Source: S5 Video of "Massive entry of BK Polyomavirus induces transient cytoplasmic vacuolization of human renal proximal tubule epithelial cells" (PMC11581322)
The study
The authors grow primary human renal proximal tubule epithelial cells (RPTECs), expose them to different doses of BK polyomavirus, and ask whether the virus causes vacuoles in the cytoplasm and how any such vacuoles relate to the viral replication cycle and to cell death.

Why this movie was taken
It is the mock-infected control (no virus) for a set of time-lapse movies of RPTECs given different virus doses. Live cells in a glass-bottom 96-well plate were filmed by widefield microscopy with a 20x objective at 37°C and 5% CO2. Grey is oblique contrast, showing cell shape and internal texture. Green is CellTox Green, a DNA stain that cannot cross intact membranes and so marks dead or damaged cells. Single panel; one image every 30 min, 188 frames, from 3.0 to 96.5 hours after mock infection (clock printed as hpi). Scale bar 50 µm.

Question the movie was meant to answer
Without virus, how do the cells look and behave over this period, and do vacuoles or green-stained cells appear, and if so when, where and how many?

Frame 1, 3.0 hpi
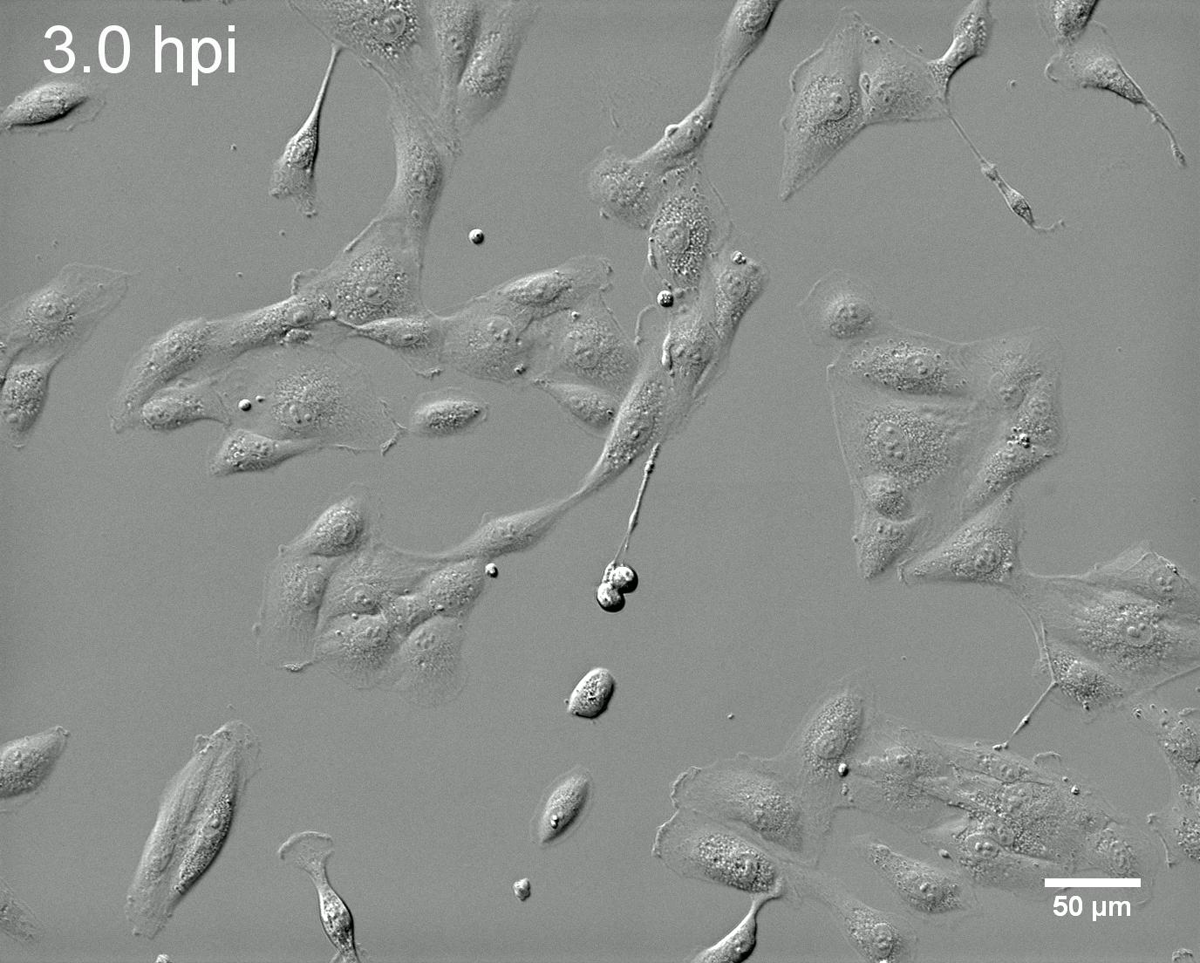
These primary proximal tubule cells come from the kidney epithelium that reabsorbs most of the filtered salt, water, glucose and protein. In the tubule they form a polarised sheet with a very active apical endocytic and lysosomal system, so some vesicles are normal for them. In culture they flatten, crawl, divide and join into islands. BK polyomavirus replicates in the nucleus of such cells. This virus-free well asks how much vacuolation and death arises without it, from culture, dish ageing or imaging alone.

At 3 h the population is subconfluent and looks healthy. Many cells have joined into islands with thin, spread margins, while others are single, spindle-shaped or trailing long thin tails, as migrating cells do. Nuclei are smooth, with prominent nucleoli, suggesting active ribosome production. Fine granules crowd around them, probably lysosomes, endosomes, mitochondria and lipid droplets, which oblique contrast cannot tell apart. A few cells hold slightly larger round vesicles, but no large vacuoles distend the cytoplasm. The touching pair of round, refractile cells near the centre could be newly divided daughters or poorly attached cells. No CellTox Green signal is visible, so no cell here has detectably lost membrane integrity, and the bare substrate leaves room to spread and proliferate.

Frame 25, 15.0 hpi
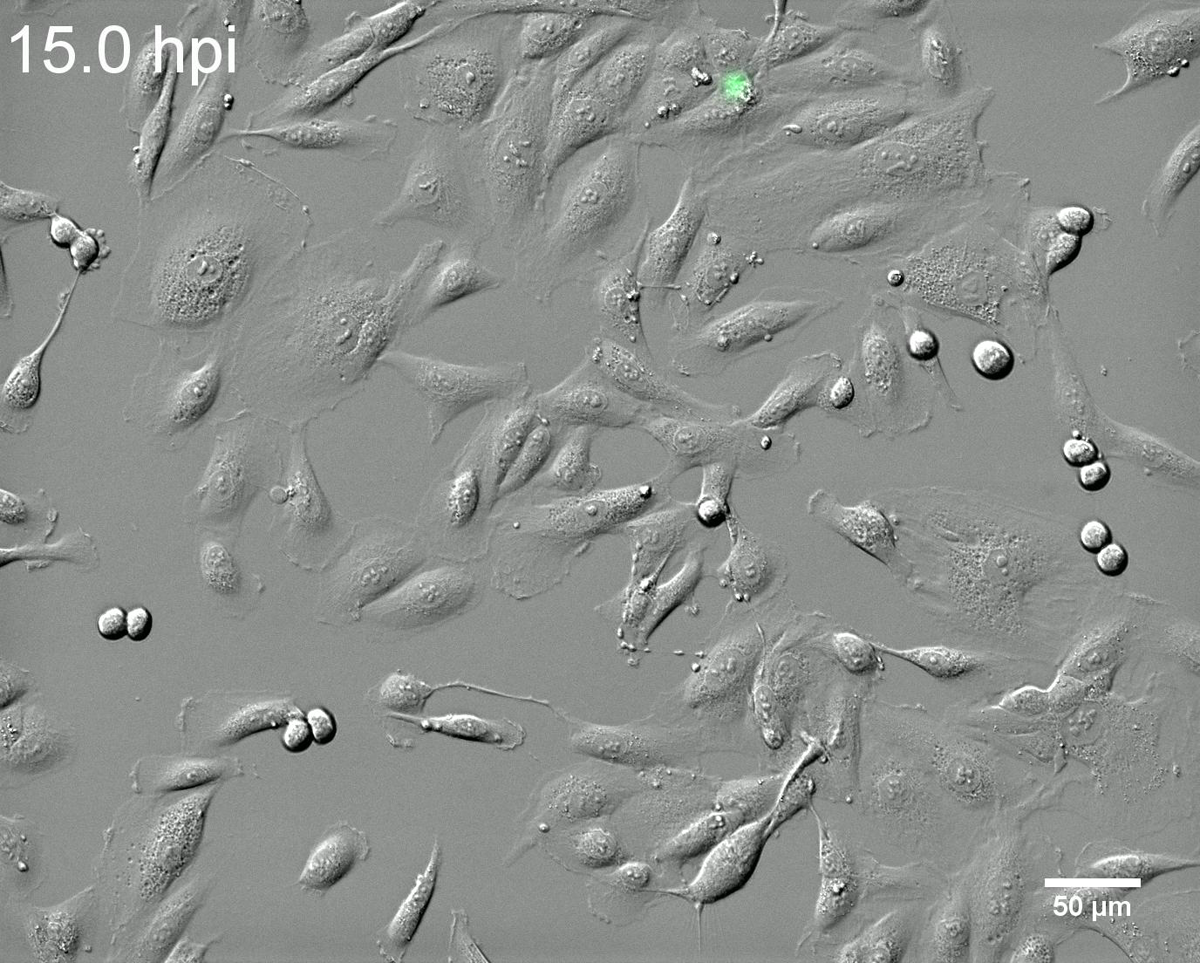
The virus-free cells are migrating and proliferating, and the islands of 3 h have broken up and re-formed into a denser population: bare dish falls from about 58% to 37% of the field. At 15 h about six tight pairs of smooth, round cells are scattered through the field, with a few single round cells. Most are probably dividing cells or new daughters, because epithelial cells loosen their adhesions and round up for mitosis. A few such pairs also came and went at 6 to 10 h and few were present at 13 h, so division is continuous, with at most a loose cluster now. The ambiguous pair of 3 h was different: it merged into one refractile body by 3.5 h and flattened by 4 h into what looks like a single cell carrying a refractile fragment, so it was more likely a poorly attached cell with debris than two daughters.

One CellTox Green-positive body now sits on debris among intact neighbours; it moved into view from the upper edge at 13.5 h, so a cell or fragment has exposed its DNA but that death was not seen. The round pairs are unstained. Several large, flat cells carry dense small vesicles around the nucleus, probably endolysosomes or lipid droplets, but no giant vacuoles. Some vesiculation and rare death therefore occur without virus.

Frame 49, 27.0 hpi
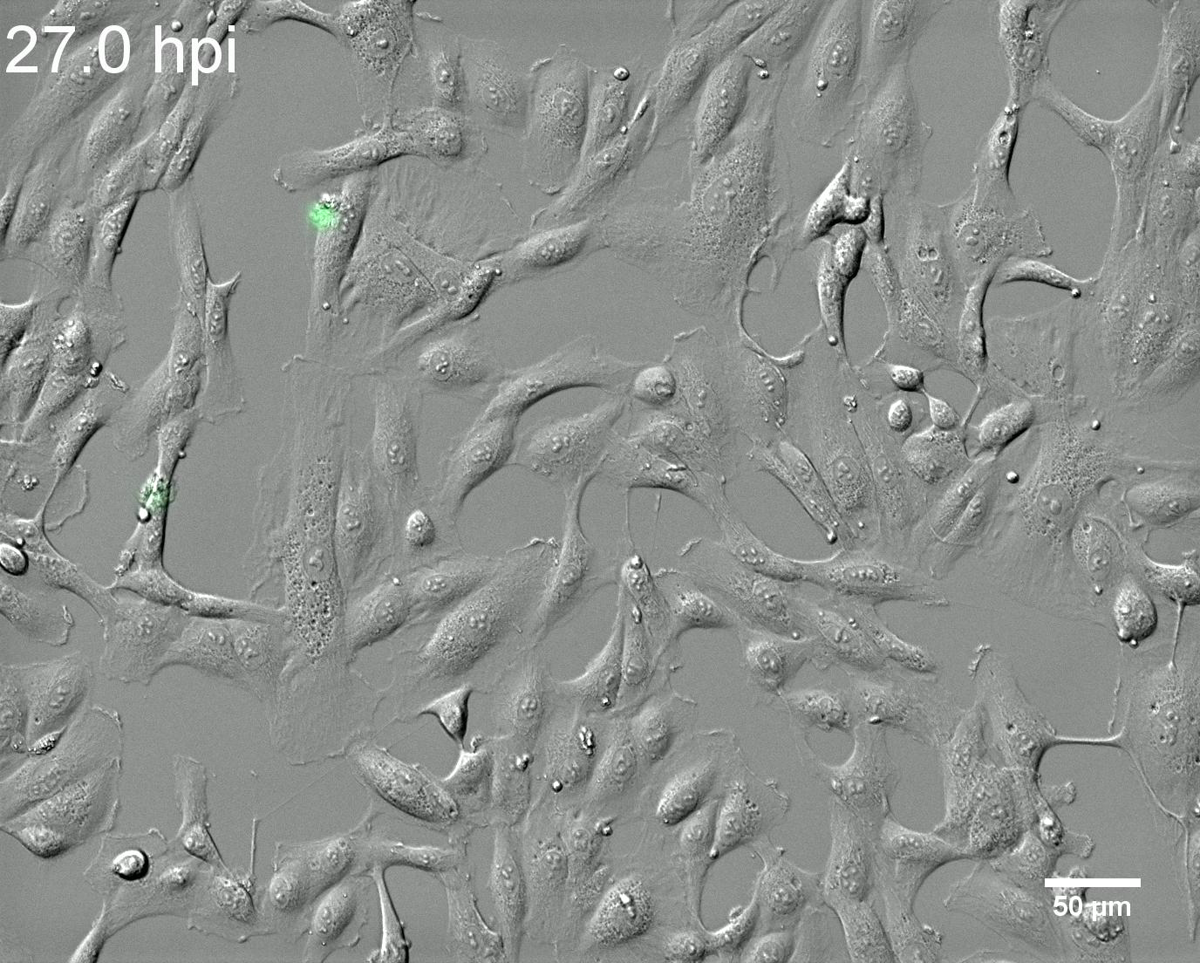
The virus-free cells are still crawling and dividing, and their islands have joined into a denser, interconnected network. Its gaps have smooth, concave edges, probably because actomyosin tension pulls on cells anchored at only a few points. Most of the 15 h round pairs had gone by 17 h with no burst of CellTox Green, supporting new daughters that respread. Smaller numbers of round cells and pairs kept appearing, so division continued less synchronously.

A second CellTox Green-positive body came into view by 19 h. Both bodies shift position with the moving cells and now sit on spread, intact-looking ones, so they are probably dead-cell remnants being carried. Proximal tubule cells can engulf such remnants, but uptake is not resolved here.

One long, flat cell, apparently one of the vesicle-rich cells from 15 h, now has distinct round vesicles a few micrometres across on both sides of its nucleus. It remains attached and excludes the dye. Modest vacuolation therefore occurs without virus or lost membrane integrity.

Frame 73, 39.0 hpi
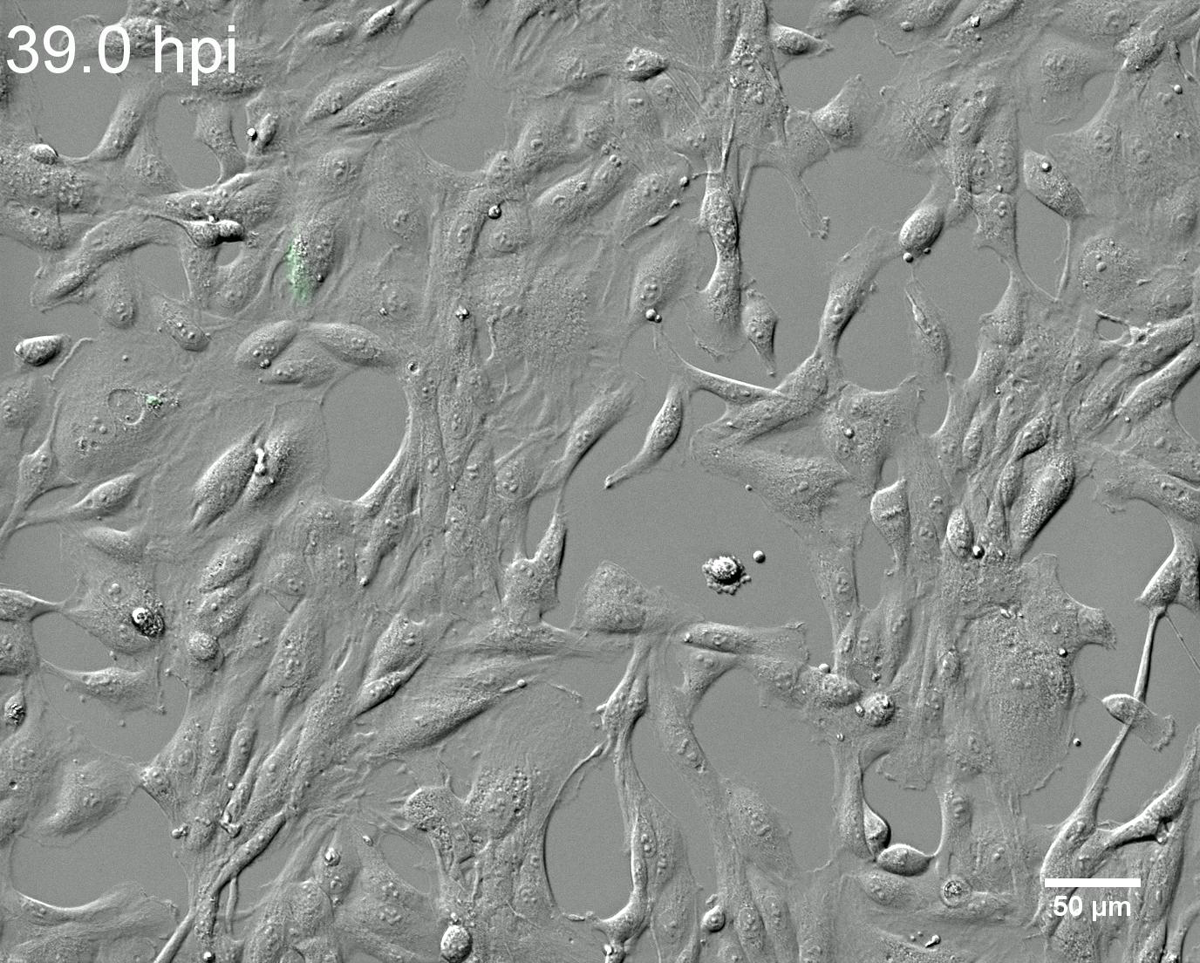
The virus-free cells are turning their network into a patchy, near-continuous sheet by dividing and spreading into free space, so bare dish drops from about 23% to 13% of the field. Round cells and pairs keep appearing without a burst of CellTox Green, as expected of mitosis. Crowded cells now lie in parallel streams, probably because neighbours align as they crawl, while the remaining gaps keep tense, concave edges.

The vesicle-rich cell most likely persists throughout: its vesicles lie in two groups at 31 to 33 h, and a flat cell on the same path still has many round vesicles around its nucleus at 37 to 38.5 h, then draws in by 39 h, always excluding dye. Its vacuolation is therefore long-lived and has not led to lysis. By 37 h another cell also holds a clear oval about 20 µm long beside its nucleus, perhaps one large vacuole.

Both CellTox Green-positive remnants have dimmed; one is smeared beside an intact nucleus and the other is a speck. This fits dispersal or degradation, perhaps after engulfment, though bleaching or focus could contribute. A round, blebbed cell in the central gap excludes the dye, so it may be stressed, dying or dividing, but its membrane is not detectably breached.

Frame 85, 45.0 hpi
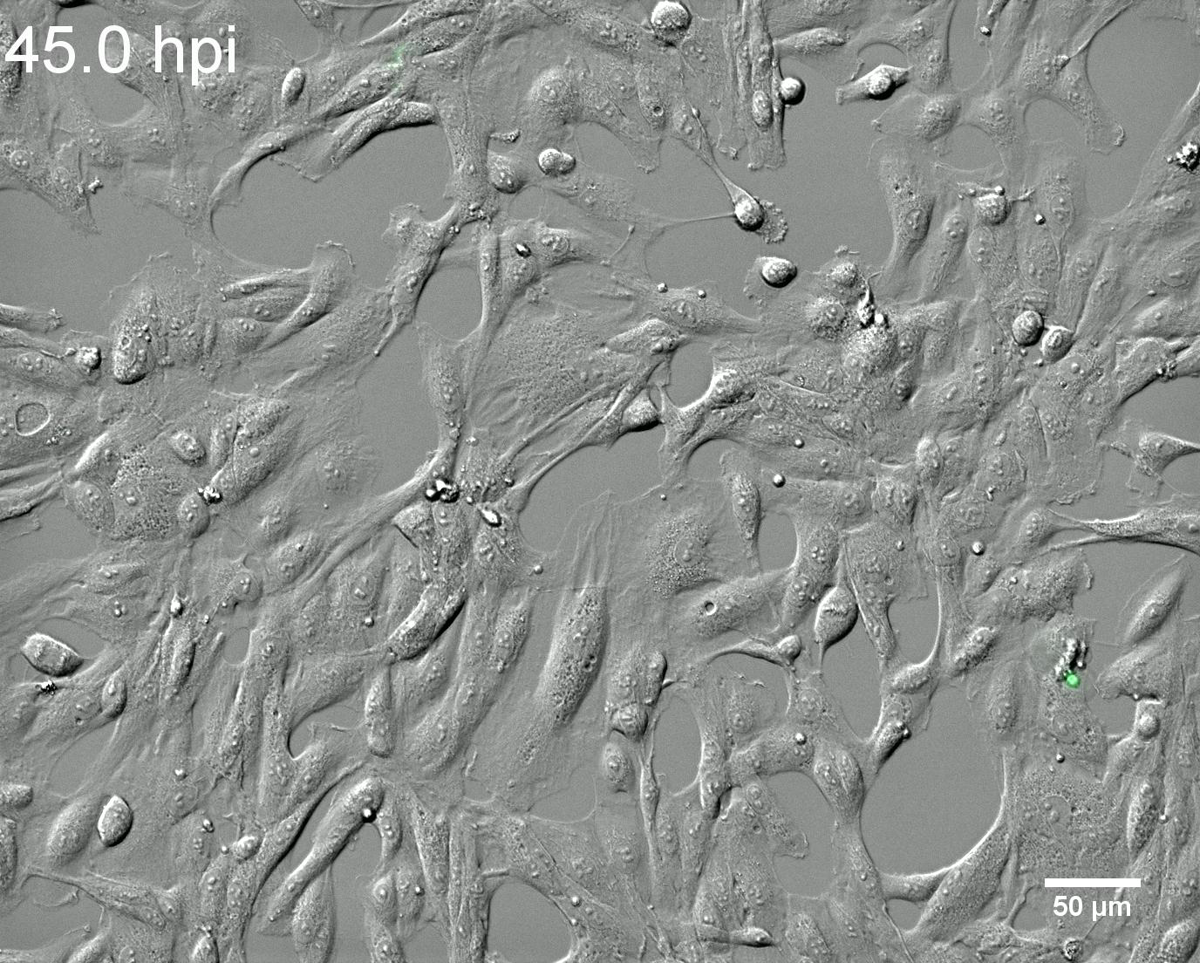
The virus-free sheet is remodelling rather than simply closing: cells have crept into the central gap, while the upper part of the sheet has pulled apart into new gaps, probably where contraction outpaced adhesion. Smooth round cells and pairs, mostly dye-negative, are now more numerous, especially along these openings, suggesting continued division, although some may be detaching.

One death can be ordered. A cell near the right edge became refractile and blebbed by 43 h, still excluded dye at 44 h, and has a bright CellTox Green-positive body by 45 h. This fits apoptosis followed by membrane failure. A fragmented cluster near the centre has stayed unstained since 42 h, so CellTox Green alone undercounts early death.

The 39 h blebbed cell put out a flat edge by 40 h and crept on without staining, so its blebbing was reversible rounding, not death. One old remnant travelled upward with moving cells; the other is almost gone. Beside the latter, the clear oval, now about 18 µm across, has stayed with one cell since 37 h; its interior has cell-like texture rather than the smoothness of bare dish, favouring a large vacuole over an open hole. Below the central gap another flat cell gains a single round vacuole of about 7 µm by 40.5 to 42 h. Several flat cells remain finely vesicular.

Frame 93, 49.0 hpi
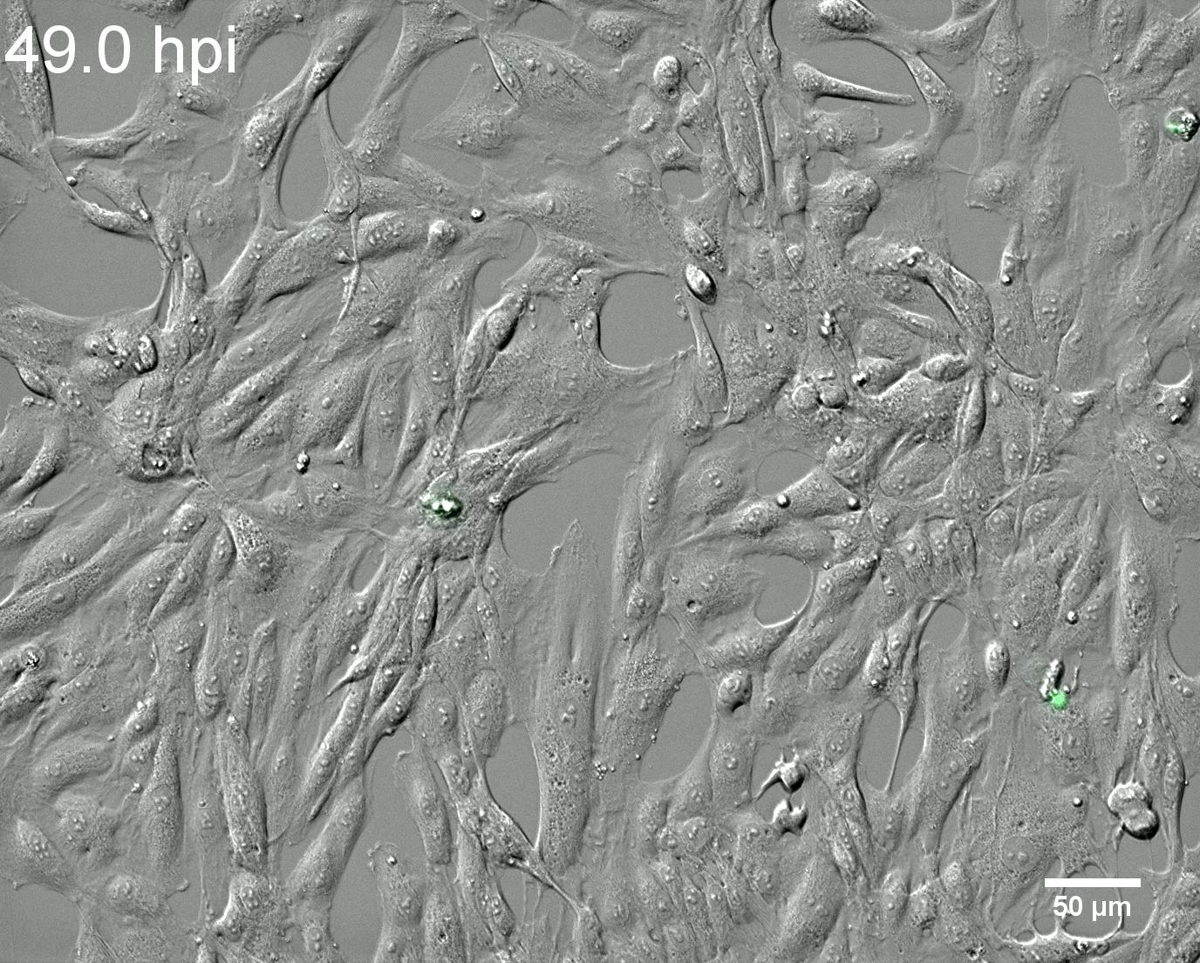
The virus-free cells are healing much of the sheet: spreading cells bridge and subdivide the upper openings that had formed by 45 h, while smaller, tense-edged gaps persist, and bare dish halves from about 12% to 6.5% of the field. Division adds cells. Rounded cells at 45 and 47 h carry a central stripe, probably a metaphase plate, and one round cell at 48.5 h has become a touching, dye-excluding pair by 49 h.

Two bodies that were already fragmented or refractile have now lost DNA containment. The central cluster, unstained since 42 h, takes up CellTox Green by about 47.5 h and brightens; the upper right-edge cluster stains by 48 to 48.5 h. This hours-long delay fits apoptosis followed by secondary membrane failure. Together with the 45 h death, three local sites now stain.

The clear oval shifts with its cell and becomes smaller and irregular, with refractile bodies at it by 49 h, again favouring a vacuole, perhaps holding engulfed material. One flat central cell keeps the roughly 7 µm round vacuole it has held since about 41 h without staining, so isolated vacuolation occurs without virus or immediate death.

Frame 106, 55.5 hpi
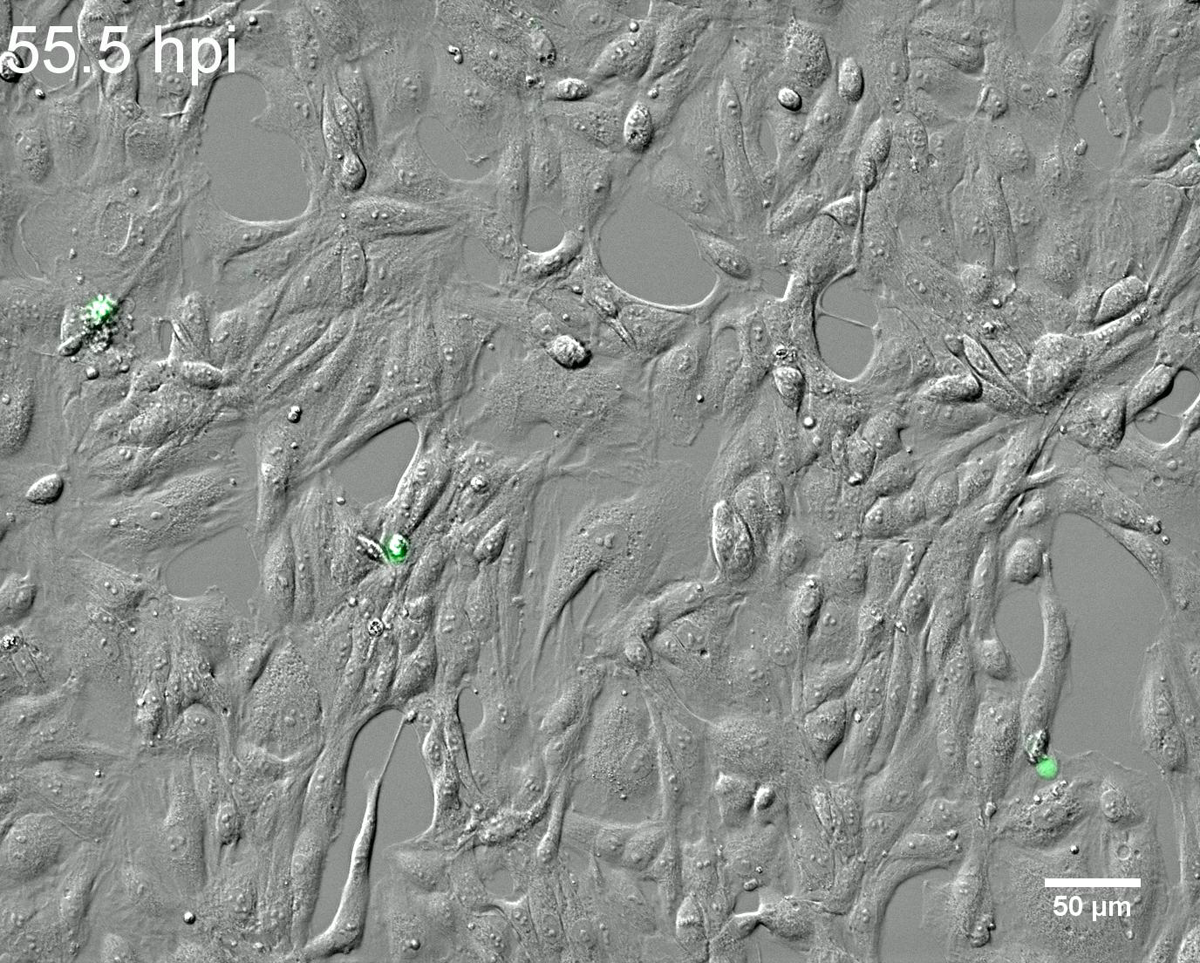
The virus-free sheet keeps growing denser while it tears and heals locally. Cells spread across much of the upper openings and the former central gap, but new gaps open toward the right and lower centre. Cells left stretched across them as thin strands suggest that contraction still exceeds local adhesion. The two spiky, half-rounded cells below the centre had flattened by 50 h without staining, favouring respreading daughters over dying cells.

A fourth local death is well ordered: a clump of rounded cells on the left blebs vigorously by 50 h, excludes CellTox Green through 53 h, then stains by 53.5 h and breaks into granular fragments. This again fits apoptosis followed by membrane failure. The central corpse compacts and moves with its neighbours, so it adds no new death.

Several flat cells remain finely vesicular, and the flat cell with a single round vacuole at 49 h still holds it, now just below and right of the centre, without staining. Small ring-shaped, granule-filled bodies stay unstained, possibly engulfed fragments. No widespread vacuolation appears.

